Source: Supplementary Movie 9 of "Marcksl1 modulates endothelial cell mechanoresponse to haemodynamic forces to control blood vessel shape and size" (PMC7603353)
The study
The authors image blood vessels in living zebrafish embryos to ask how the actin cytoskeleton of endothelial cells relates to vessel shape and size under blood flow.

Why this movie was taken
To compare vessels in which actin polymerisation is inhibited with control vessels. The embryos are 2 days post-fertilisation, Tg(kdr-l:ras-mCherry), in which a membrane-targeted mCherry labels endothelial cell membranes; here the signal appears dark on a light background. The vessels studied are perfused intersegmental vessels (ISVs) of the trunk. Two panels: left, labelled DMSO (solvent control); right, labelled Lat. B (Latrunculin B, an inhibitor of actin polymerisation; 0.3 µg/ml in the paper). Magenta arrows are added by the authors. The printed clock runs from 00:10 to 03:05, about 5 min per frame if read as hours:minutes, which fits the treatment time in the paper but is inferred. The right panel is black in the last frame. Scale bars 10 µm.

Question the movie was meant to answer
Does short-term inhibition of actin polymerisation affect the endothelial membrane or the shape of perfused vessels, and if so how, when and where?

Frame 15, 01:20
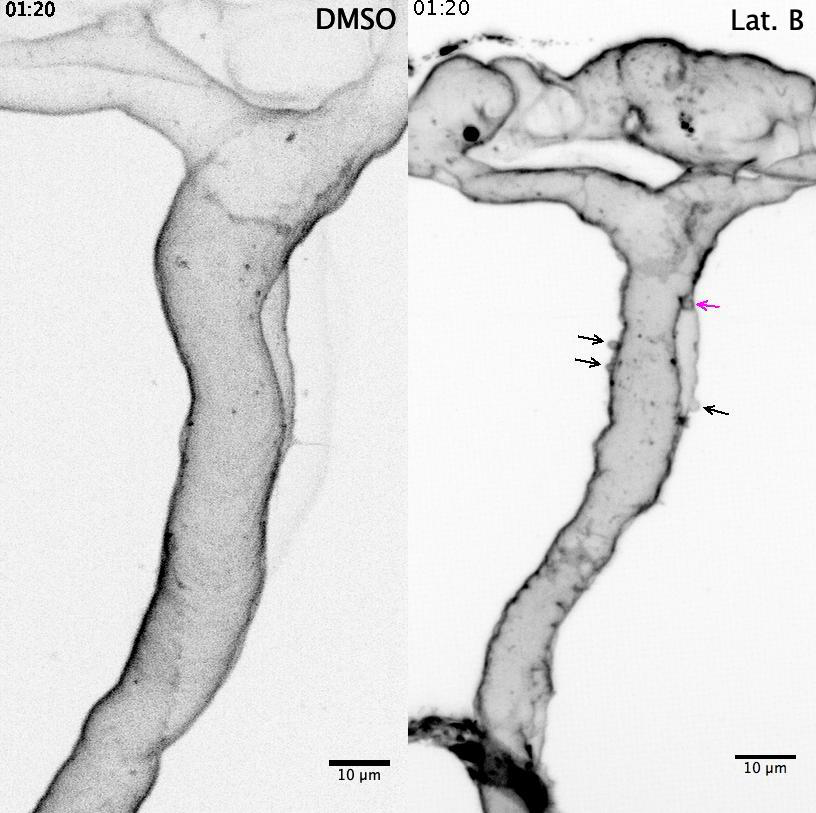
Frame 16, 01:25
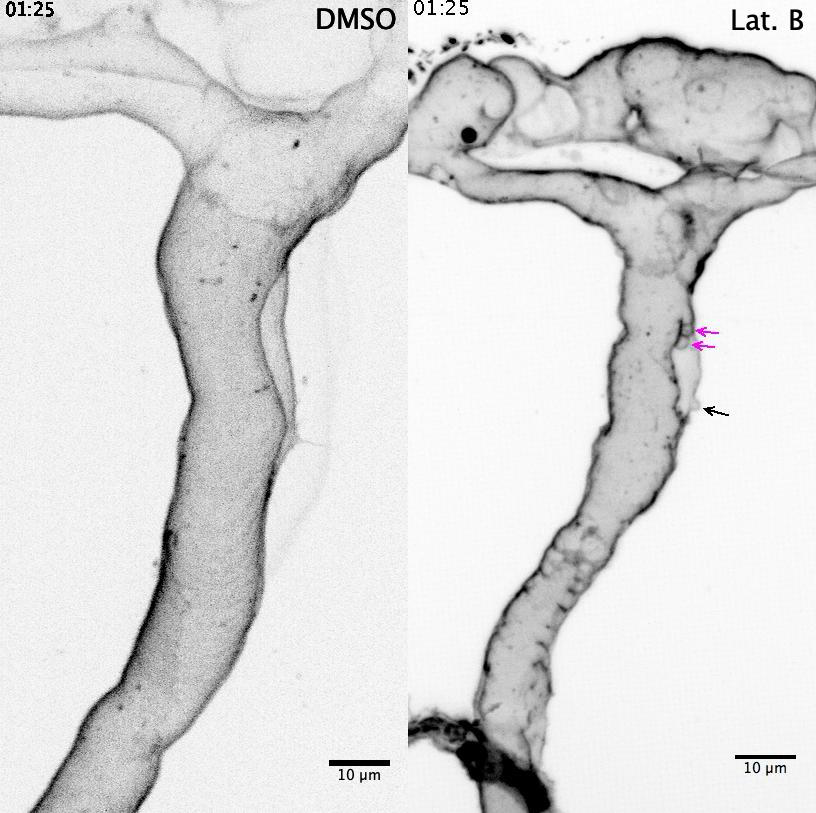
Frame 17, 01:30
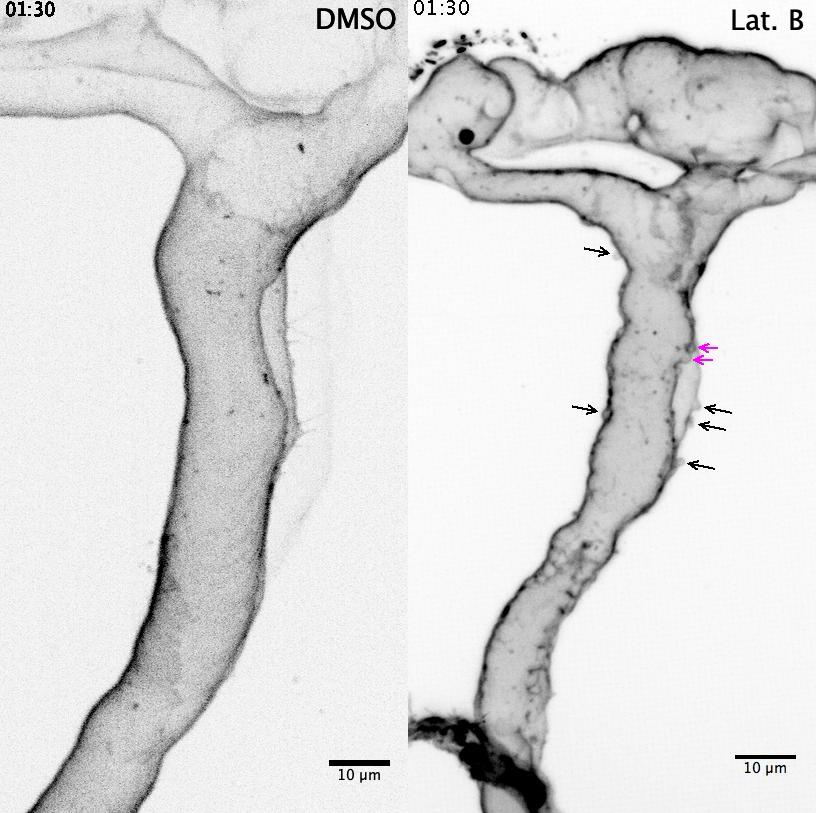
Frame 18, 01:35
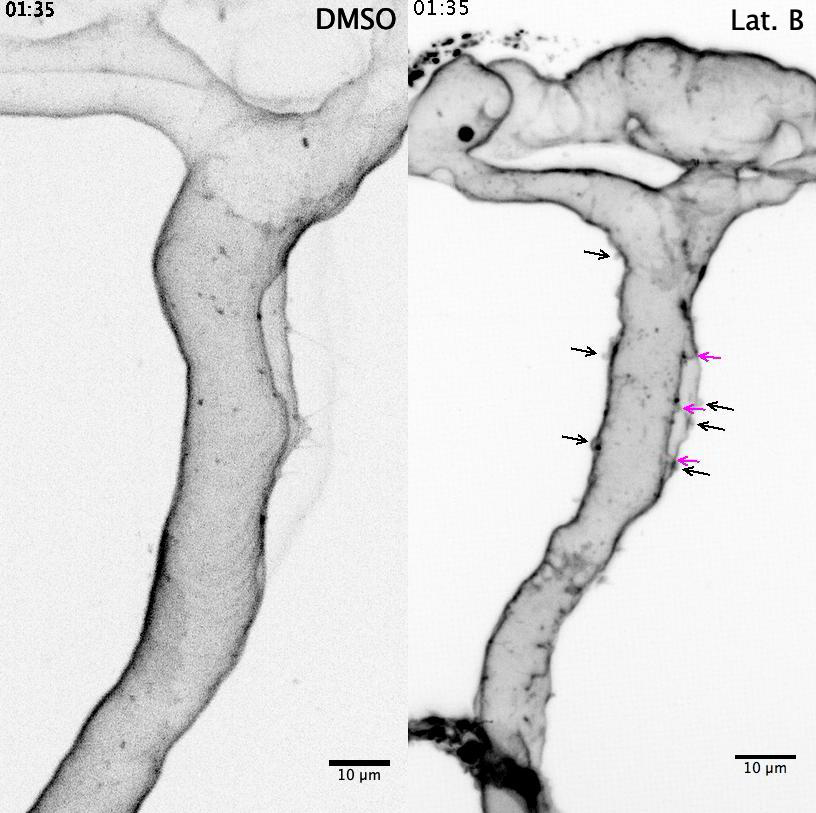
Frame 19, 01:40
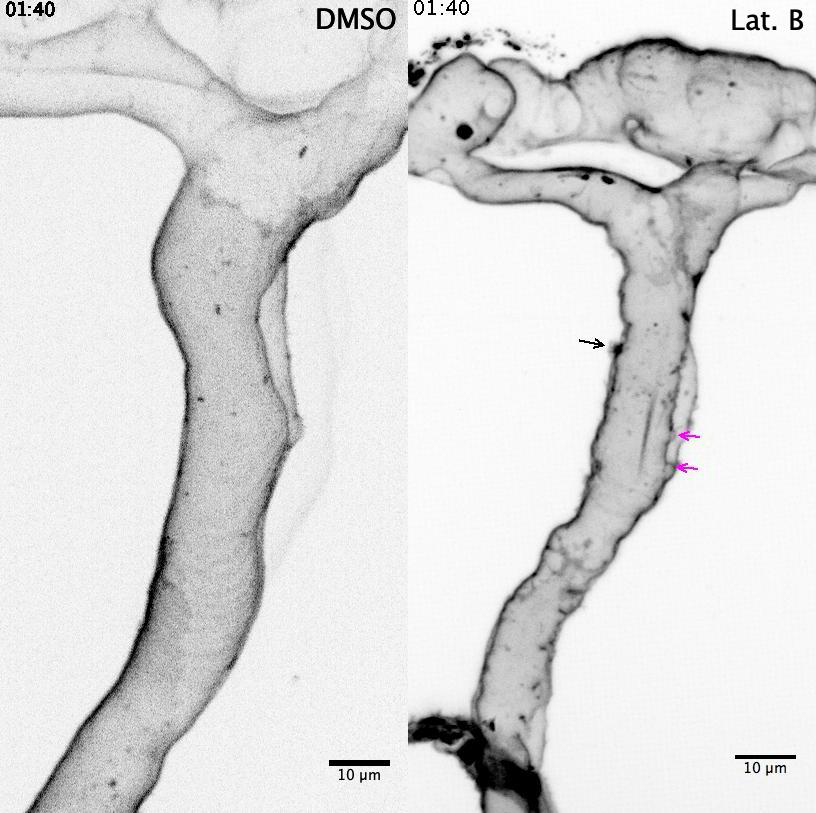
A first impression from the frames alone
Outer blebs return to a few fixed wall levels. Seen: the authors' black arrows fall repeatedly at about the same levels. On the compartment side, one level is marked around 01:05, 01:20–01:35 and 02:10. A second, roughly one scale-bar length further ventral, is marked around 01:15, 01:30–01:35 and 02:40–02:50. On the opposite wall, one level recurs around 01:20, 01:35–01:40 and 02:15. The quiet gaps between visits suggest re-blebbing rather than one persistent bleb. Inference: lasting weak patches exist, at a junction, a gap in matrix or neighbouring tissue support, or a persistent cortical defect. The levels seem to stay put while the compartment itself shifts, which hints at a cause outside the moving cell body. Arrows may be selective, and levels are judged by eye without drift correction.

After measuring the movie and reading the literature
Some drug-induced vessel blebs return to old spots
In one zebrafish vessel treated with an actin-blocking drug, the outward blebs marked by the authors came back to two spots on one wall, but not clearly on the other wall, and chance cannot be ruled out.

What is missing comes first. There is one Latrunculin B vessel, no actin, junction or matrix marker, and a 5 min interval. A blind test of clustering was run and did not reach significance (right wall p = 0.08, left wall p = 0.22).

The claim was that outer blebs return to a few fixed levels on both walls. On the wall beside the pale compartment, 6 of 8 arrowed episodes fall on two levels: one in frames 12, 15-18 and 25, the other about 9.5 µm further ventral in frames 14, 17-18 and 31-33, each agreeing within about 3 px. Neck drift is about 1 px or less. At the upper level the wall is smooth or only slightly bulged between visits; at the lower level a faint bump persists after frame 19.

On the opposite wall no tight level with three visits was found among 10 arrowed episodes. The claimed level is a band 14-20 px wide with a dark clump in most of the supposed gap, and clustering is at chance (p = 0.82). On the compartment side the arrows cluster against a 200 px wall (p = 0.01) but not within the bleb-prone 75 px (p = 0.22). Unmarked bumps show that the arrows are selective.

The compartment's ventral end slides from about y 320 to 470 while the levels stay (by eye). This does not show a cause outside the cell: the compartment is probably the cell body (inference), which can slide within a cell whose outer cortex keeps its place.

Other movies give limited support. In CK666, 1 of about 5 sites deflates to a dark cap and refills after 30-60 s, near an abrupt change in the movie. In a Marcksl1 movie, 1 of 2 boxed patches blebs again. Neither tests a memory lasting an hour. Blebs in Fig. 9b live about 1-2 min, so the main movie undersamples them.

An incompletely repaired patch of cortex re-inflating under blood pressure is slightly favoured (about 40%) over chance with selective arrows (about 35%) and a fixed external feature or wall bend (about 15%). The cause is untested.

The passages and figures I read in the source paper count blebs and describe retraction, persistence and secondary blebs, but not repeat sites. The nearest outside paper opened, PMC5532237, already shows non-random bleb sites in Dictyostelium. What is left as new is a suggestion from one wall of one vessel. Imaging every 10-15 s with markers in many vessels would settle it.

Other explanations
1. Chance plus selective arrows in a short bleb-prone stretch (about 35%). FOR: p = 0.12-0.22 with a 75 px null; blind p = 0.08; other levels bleb at 426 and 442; unmarked bumps. AGAINST: two levels with three visits each within about 3 px.
2. Fixed feature such as a junction, matrix gap, wall bend or tissue boundary (about 15%). FOR: levels stay while the compartment moves; lasting outline bumps; B coincides with the compartment's ventral tip from frame 17 on. AGAINST: site B blebs in frame 14 before the tip arrives; no marker. The pale compartment is probably the cell body or nucleus (inference) and can slide inside a cell, so a fixed level does not point outside it.
3. Old filopodium bases (about 5%). FOR: a filopodium roots near A in frames 2-3. AGAINST: proximity not better than chance, p = 0.12.
4. One persistent bleb (about 5%). AGAINST: wall smooth or only slightly bulged between visits at A. Within multi-frame episodes it cannot be tested: blebs in Fig. 9b last about 1-2 min and frames are 5 min apart.

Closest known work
PMC7603353 (source; opened by passages): same vessel and weak-cortex model, secondary and persistent blebs; does not map repeat sites in the passages read. PMC5532237 (opened by passages): nearest outside paper; Dictyostelium bleb sites are non-random and partly predicted by cell geometry, tested against random sites; not about return to a site, vessels or Latrunculin. Abstract only: PMC9037949 (cortex rupture and myosin clusters), PMC5709380 (size of weakened cortex), PMC10110502 (neighbour tension and germ cell blebs). Left as new: only a suggestion of repeat visits over 65-95 min in one perfused vessel. No match in six searches of titles and abstracts, which is limited coverage.

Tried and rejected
Drift: rejected as the cause. Automatic compartment segmentation failed, so its ends were read by eye. First contour run caught magenta arrows at frame 19; repeated with them removed. Filopodium bases: no significant link. CK666 whole-crop registration unreliable; local registration and eye used. CK666 frames 51 and 60 onward show abrupt multi-bleb changes, possibly imaging-related, not pursued; the CK666 refill is close to this change. An earlier draft put the CK666 gap at frames 55-56 and the best explanation at 50%; both corrected here.

